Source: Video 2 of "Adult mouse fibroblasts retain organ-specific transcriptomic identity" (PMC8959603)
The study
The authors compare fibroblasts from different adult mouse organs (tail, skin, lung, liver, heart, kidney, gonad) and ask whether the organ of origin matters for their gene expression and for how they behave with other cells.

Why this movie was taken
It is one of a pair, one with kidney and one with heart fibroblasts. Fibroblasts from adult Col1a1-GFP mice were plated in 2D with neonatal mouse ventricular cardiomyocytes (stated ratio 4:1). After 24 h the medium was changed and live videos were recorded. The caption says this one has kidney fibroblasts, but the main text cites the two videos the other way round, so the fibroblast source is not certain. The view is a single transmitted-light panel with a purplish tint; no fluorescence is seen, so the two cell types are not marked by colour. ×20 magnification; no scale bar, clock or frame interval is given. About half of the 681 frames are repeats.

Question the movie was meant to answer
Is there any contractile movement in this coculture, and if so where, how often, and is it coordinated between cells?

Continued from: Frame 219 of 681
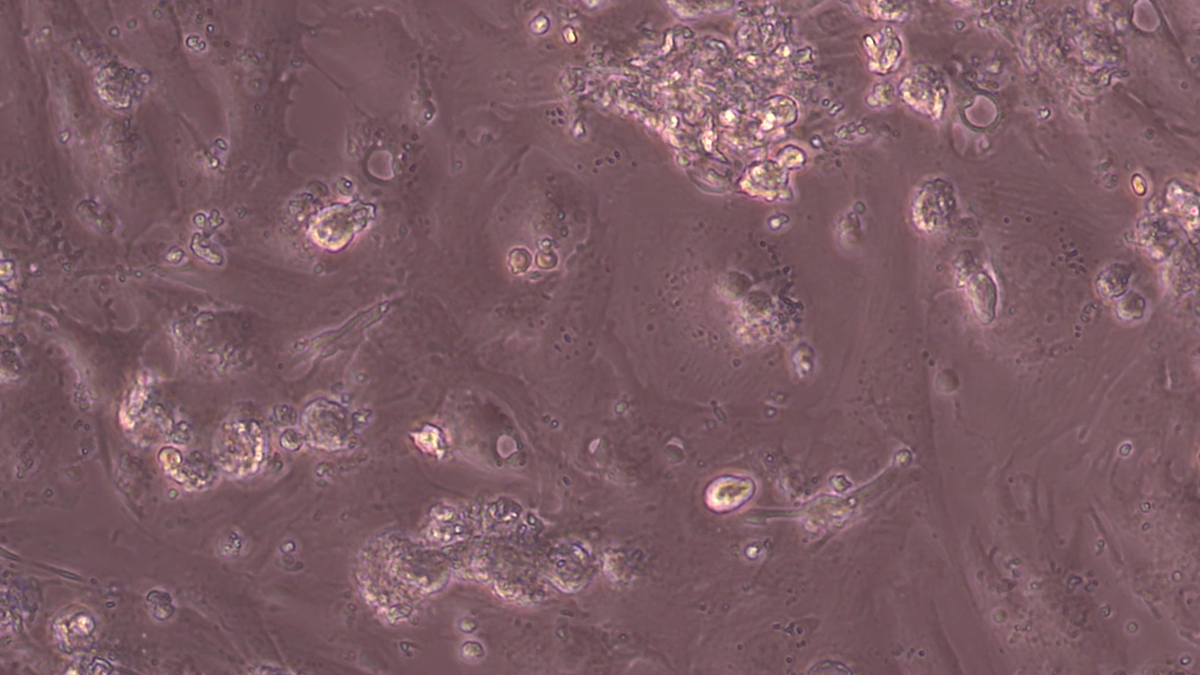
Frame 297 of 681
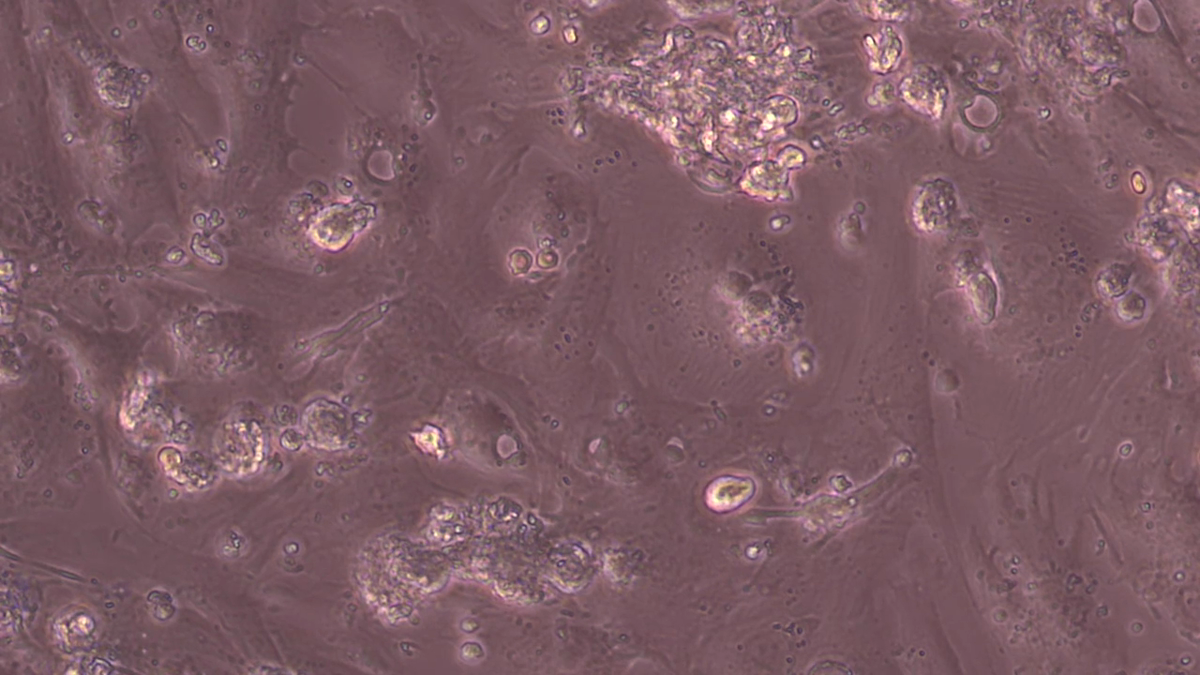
The elongated cell is at its most active so far, with four brief jerks near frames 231, 243, 271 and 283, all toward its lower end. Their spacing alternates between about 12 and 28 frames, so the rhythm is still uneven. None of its neighbours moves in time with it.

The curved chain of rounded, granular cells on the left keeps its shapes and gaps, and the spread cells around it are not drawn inward. If these were beating cardiomyocytes, their granular interiors should tighten and their contacts tug on one another; they show only a slight random trembling. Small out-of-focus bodies drift steadily across the field in one shared direction, which fits slow movement of the medium, and a few loosely held ones below are nudged the same way while the attached cells stay put. Any cardiomyocytes in the clumps are probably quiescent, rarely firing or no longer viable; appearance alone cannot separate these.

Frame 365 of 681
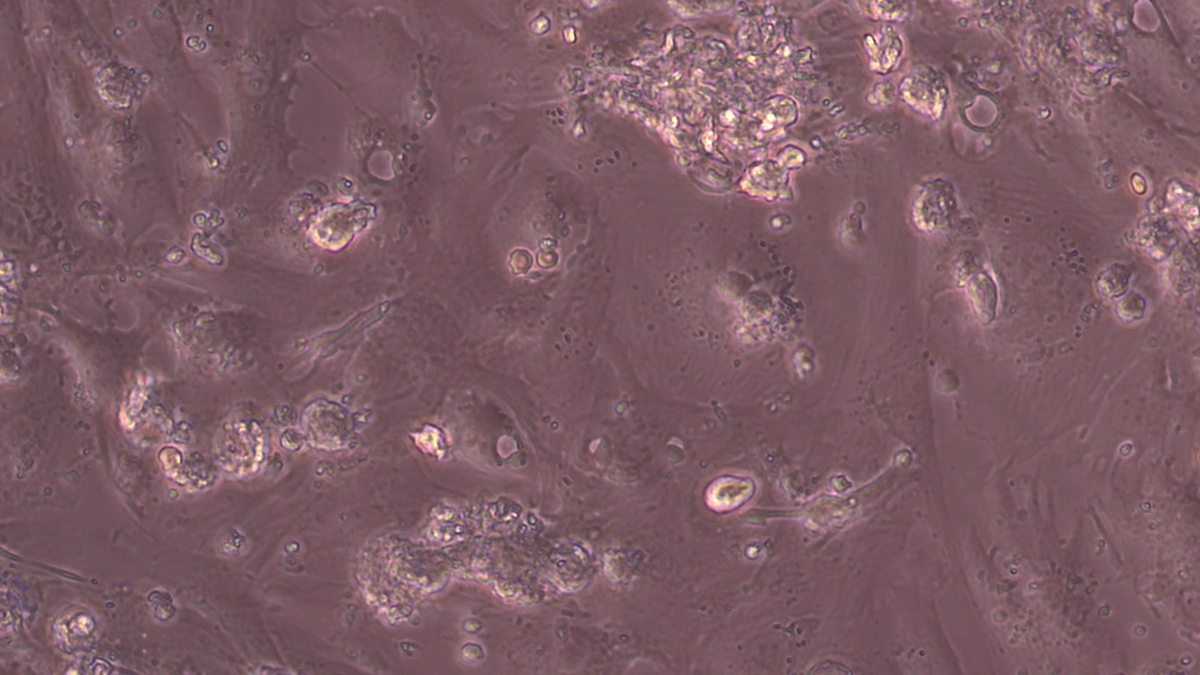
The elongated cell jerks three more times past the movie's midpoint, near frames 313, 349 and 363, again briefly and toward its lower end. The uneven gaps continue, and no other cell moves in time with it, so this remains one cell acting alone.

On the left, the granular, domed cell above the curved chain keeps its outline. The thin beaded strand crossing the spread cells, which a pull from either side should bend or shift, stays in line. The chain and the bright rounded cell above it also hold their spacing, so no strong twitch is arising here or arriving from neighbouring islands. The spread cells do not advance or retract, consistent with steady adhesion and tension, although the recording may simply be too short for fibroblast migration to show. Any cardiomyocytes in the clumps are probably quiescent, and stillness alone cannot show whether the fibroblasts are responsible.

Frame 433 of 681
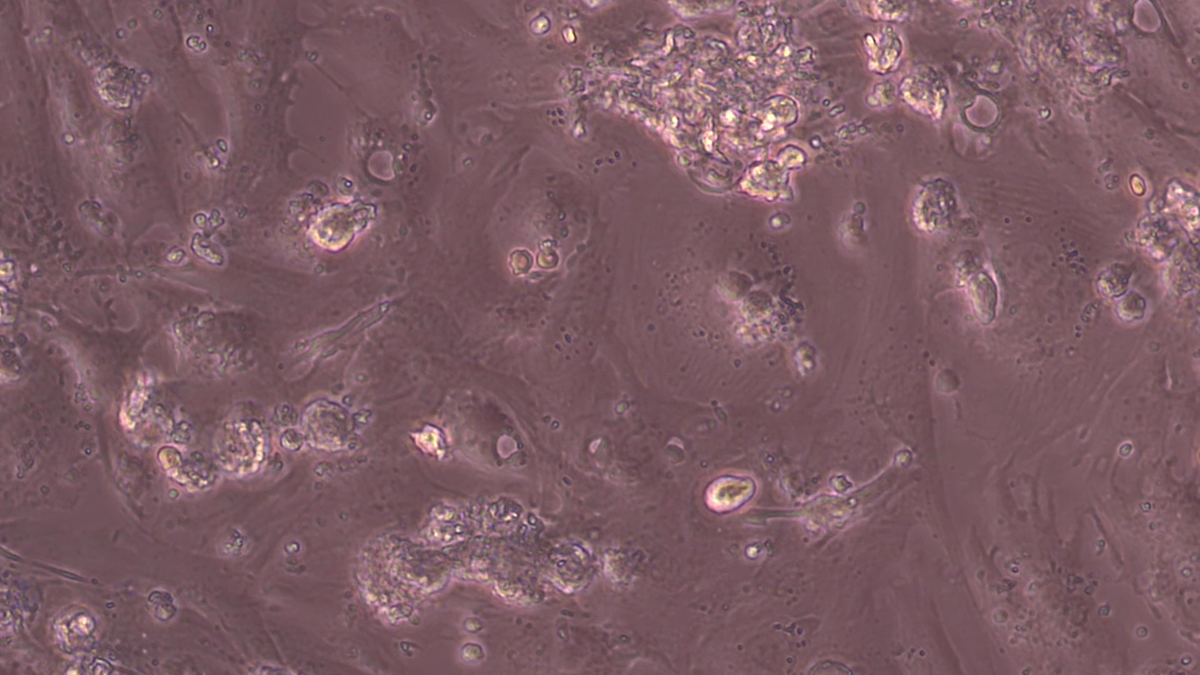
The elongated cell gives one jerk near frame 425, this time held slightly longer and followed by a small recoil the other way, after about sixty quiet frames. The recoil fits an elastic attachment being stretched and released, though a single case is weak evidence.

On the left, the domed granular cell, the curved chain below it and the beaded strand keep their shapes and alignment. The spindle cell to their right, with lines running along its length, also keeps its length, and the spread cells around it are not drawn toward it. A small oval body near the right-hand clumps shifts very slightly while its attached neighbours stay put, so it is probably loosely held rather than pulled by a contracting cell. The repeated absence of deformation in the islands makes strong beating there still less likely. Any cardiomyocytes in them are probably quiescent or no longer viable, and nothing here separates a fibroblast effect from poor cardiomyocyte health.

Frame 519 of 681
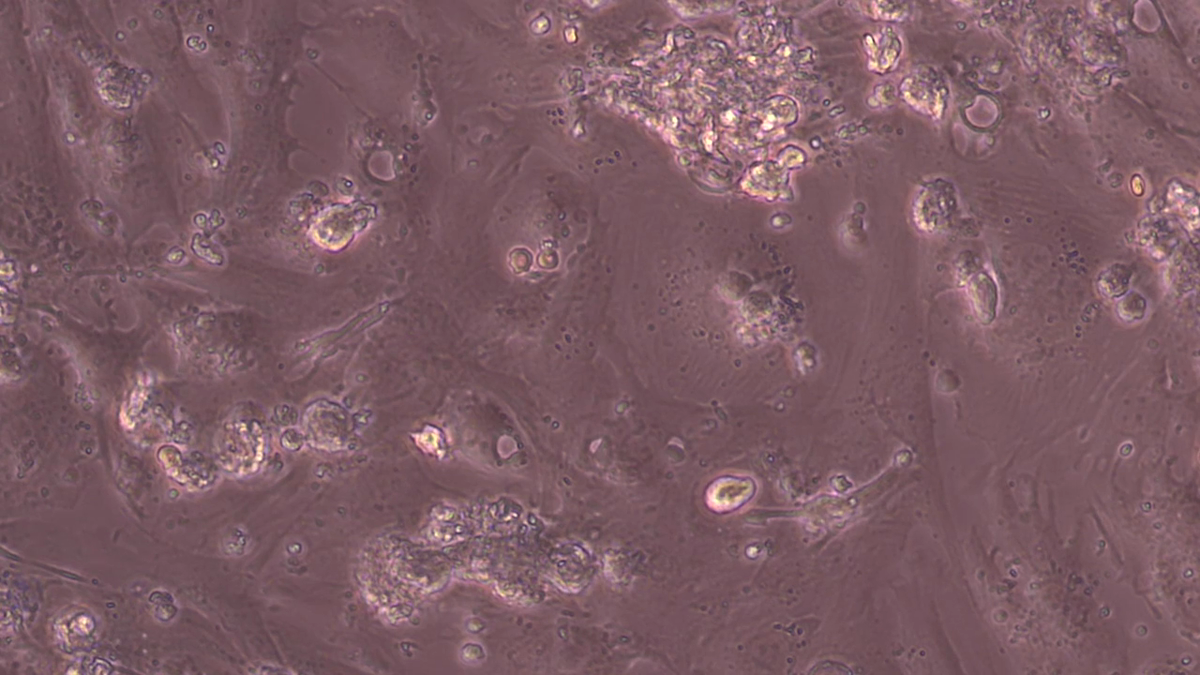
The elongated cell jerks near frame 473 and, more faintly, near frame 505, while every clump stays mechanically quiet. In the flat cell just beside it, faint parallel lines run from near the rounded cell toward the right-hand clump. They are probably actomyosin stress fibres, and neither they nor the dark granules below them shift. A cell spread like this can hold constant tension between its adhesions, so its stillness means steady load rather than no force, and it shows no added pulse of tension from the elongated cell or the adjoining clump.

That a neighbour lying so close is not moved suggests that the jerk is weak or poorly anchored to it. A small body just below the upper aggregate changes its appearance slightly while the attached cells around it stay put, which fits loosely held material. Any cardiomyocytes in the clumps remain probably quiescent or no longer viable, and the cause remains open.

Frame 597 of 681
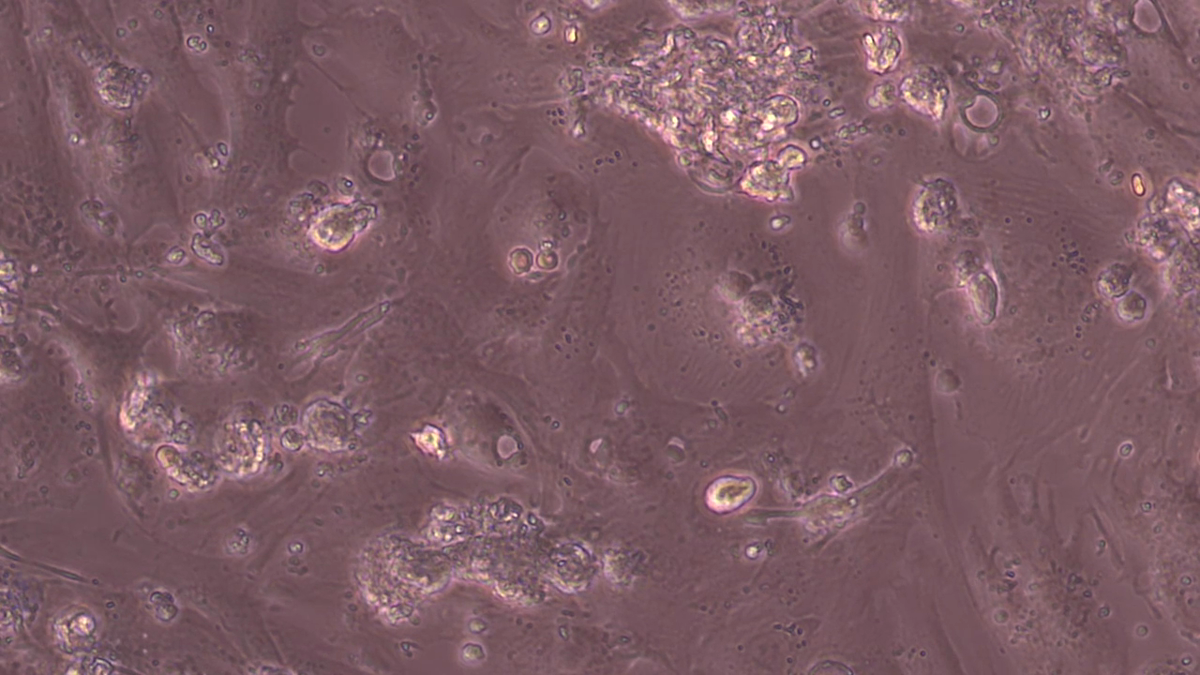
The elongated cell gives its largest jerk near frame 527, still only about half a percent of its length, with two weaker ones near frames 547 and 563. All go toward its lower end and return within a few frames. No other cell moves in time with them, and they do not keep step with the faint sway at the edge of the field, so the two movements look independent.

On the left, the domed granular cell, the curved chain, the beaded strand and the spindle cell keep their shapes and spacing, and the lower clumps and upper aggregate do not tighten. Small free-looking bodies, such as the one just below the upper aggregate and the oval one near the right-hand clumps, tilt slightly both ways, which suggests passive rocking in the medium rather than a pull. Any cardiomyocytes in the clumps are probably quiescent or no longer viable, and a fibroblast effect cannot be separated from poor cardiomyocyte health.

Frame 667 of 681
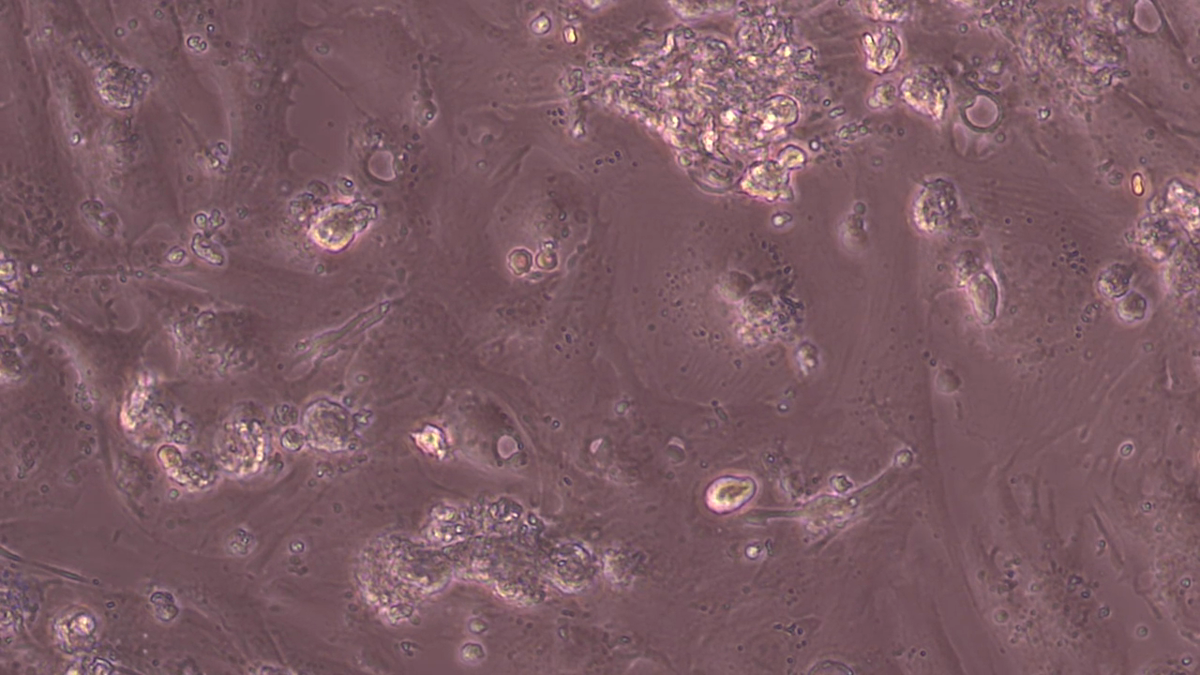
The elongated cell continues its irregular jerks, faintly near frames 611 and 645 and more clearly near 665. The rest of the coculture stays mechanically quiet. The curved chain on the left keeps the gaps between its granular cells, and the domed cell above it and the spindle cell beside it hold their shape. The upper aggregate and lower clumps do not tighten, and the loose bodies below the aggregate and near the right-hand clumps rock slightly again.

For the question asked, contractile-looking movement is present but weak, local and uncoordinated: one cell jerks about once every 30 frames at uneven intervals, and a faint, regular sway persists at the field's edge. The cells of the paired recording swing together about twice as often and by several times as much. Most candidate cardiomyocytes here are probably quiescent or no longer viable, while the spread cells, probably mostly fibroblasts, stay attached under steady tension. Because the fibroblast source is uncertain and nothing reports cardiomyocyte number or health, this movie alone cannot attribute the quiet to kidney or heart fibroblasts.

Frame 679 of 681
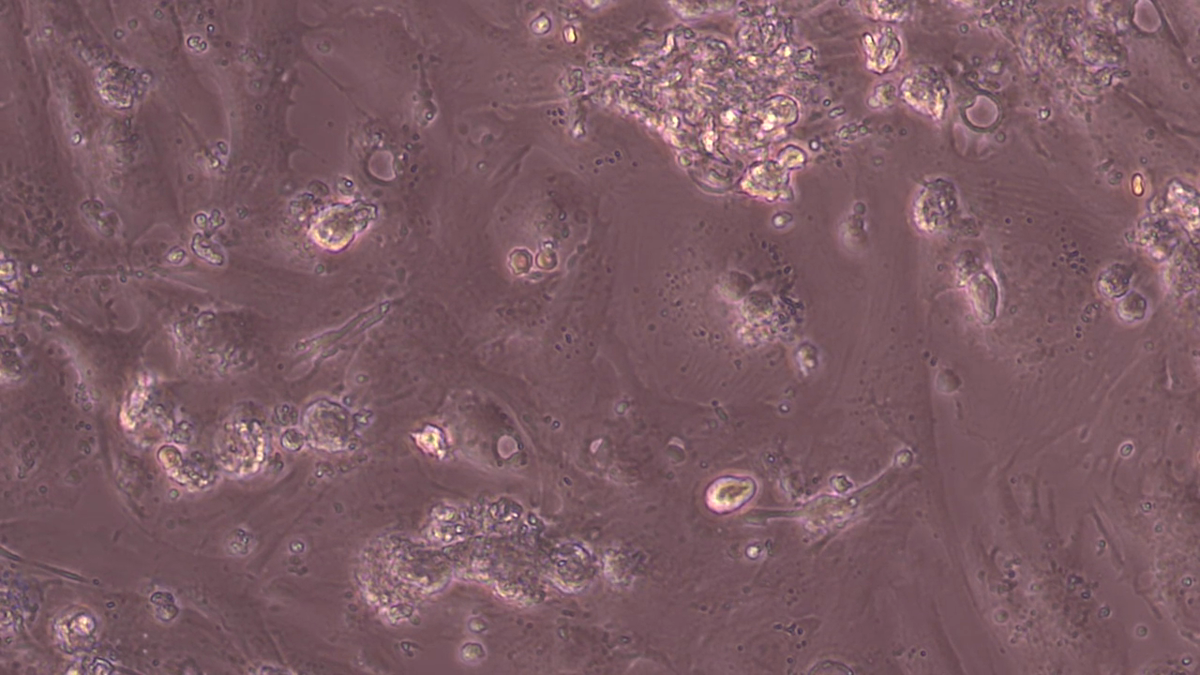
The coculture ends mechanically quiet, with no cell or clump shortening and relaxing over these last frames. The elongated cell is in one of its pauses. On the left, the curved chain keeps the gaps between its granular cells, the domed cell above it keeps its outline, and the beaded strand stays in line. These frames follow one another closely, so a twitch lasting several of them should have shown as granules drawn inward and then released; none did.

The silence is shorter than many of the elongated cell's earlier gaps, so it does not mean that its activity has stopped. The clumps, which never beat visibly, may be quiescent or no longer viable, while the spread cells, probably mostly fibroblasts, hold steady adhesion and tension. Separating fibroblast suppression from poor cardiomyocyte health would need a cell-type label, a calcium or voltage readout, and cardiomyocytes cultured alone for comparison.

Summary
Neonatal cardiomyocytes can beat spontaneously: calcium enters with each action potential, sarcomeres shorten, and gap junctions can pass the excitation to neighbours. Fibroblasts attach, spread and bear steady tension, and may bridge, separate or electrically load the cardiomyocytes. Without labels, neither cell type can be identified securely here.

At frame 1 the cells already form an almost continuous flat layer with scattered refractile clumps. Throughout the movie the upper aggregate, the lower clumps, the curved chain, the domed cell and the spindle cell show no beat, and granules in the broad flat cell below the upper aggregate show no shared shift and return. One cell differs. The elongated cell below the rounded cell gives about 23 brief jerks, the clearest near frames 41, 79, 179, 349, 473 and 527. Each goes toward its lower end, returns within a few frames and covers at most about half a percent of the cell's length. A still fainter, regular sway, about every 16 frames, affects a pale round body and the slender cell beside it at the edge of the field, and a rounded cell at the edge beside the upper aggregate.

Small out-of-focus bodies drift steadily in one direction across the whole field, the fastest by about a quarter of its width, and bodies beside the lower clump move a short way in the same direction while the clump stays put. This is probably slow movement of the medium, not beating. Real times are unknown.

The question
Contractile-looking movement is present, but it is sparse, weak and not coordinated. The elongated cell jerks at uneven gaps of 12 to 66 frames, 30 on average. No neighbour moves with it, and its jerks do not keep step with the sway at the field's edge. The clumps show no beat, although shortening held nearly isometric by adhesions would be missed. In the paired recording, movement over most of the field keeps the same time, about every 15 frames, and is several times larger. If both films were sampled alike, beating of that strength and pace could not have been overlooked here. The movie cannot tell fibroblast suppression from poor cardiomyocyte health or number, nor prove that the elongated cell is a cardiomyocyte, and the fibroblast source remains uncertain.

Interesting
1. The elongated cell's jerks are quick, brief and nearly all in one direction, which fits sporadic contraction better than random jostling. The movement is certain; its cause is probable only. A calcium or voltage dye with troponin or α-actinin staining would test it, and a myosin inhibitor should abolish it.

2. The regular sway at the edge of the field has a period close to the beat of the paired recording. It may be a tug from beating cells outside the view, or vibration of the dish. The rhythm is fairly certain, its source is not. Filming the neighbouring field, or a cell-free dish on the same stage, would separate these.

3. The broad flat cell below the upper aggregate has two rounded bodies ringed by granules. It could be a binucleate cell, possibly a cardiomyocyte, or a cell with rounded material lying on it or engulfed by it. My confidence is low. DNA staining with troponin or α-actinin, plus Col1a1-GFP, would test this.

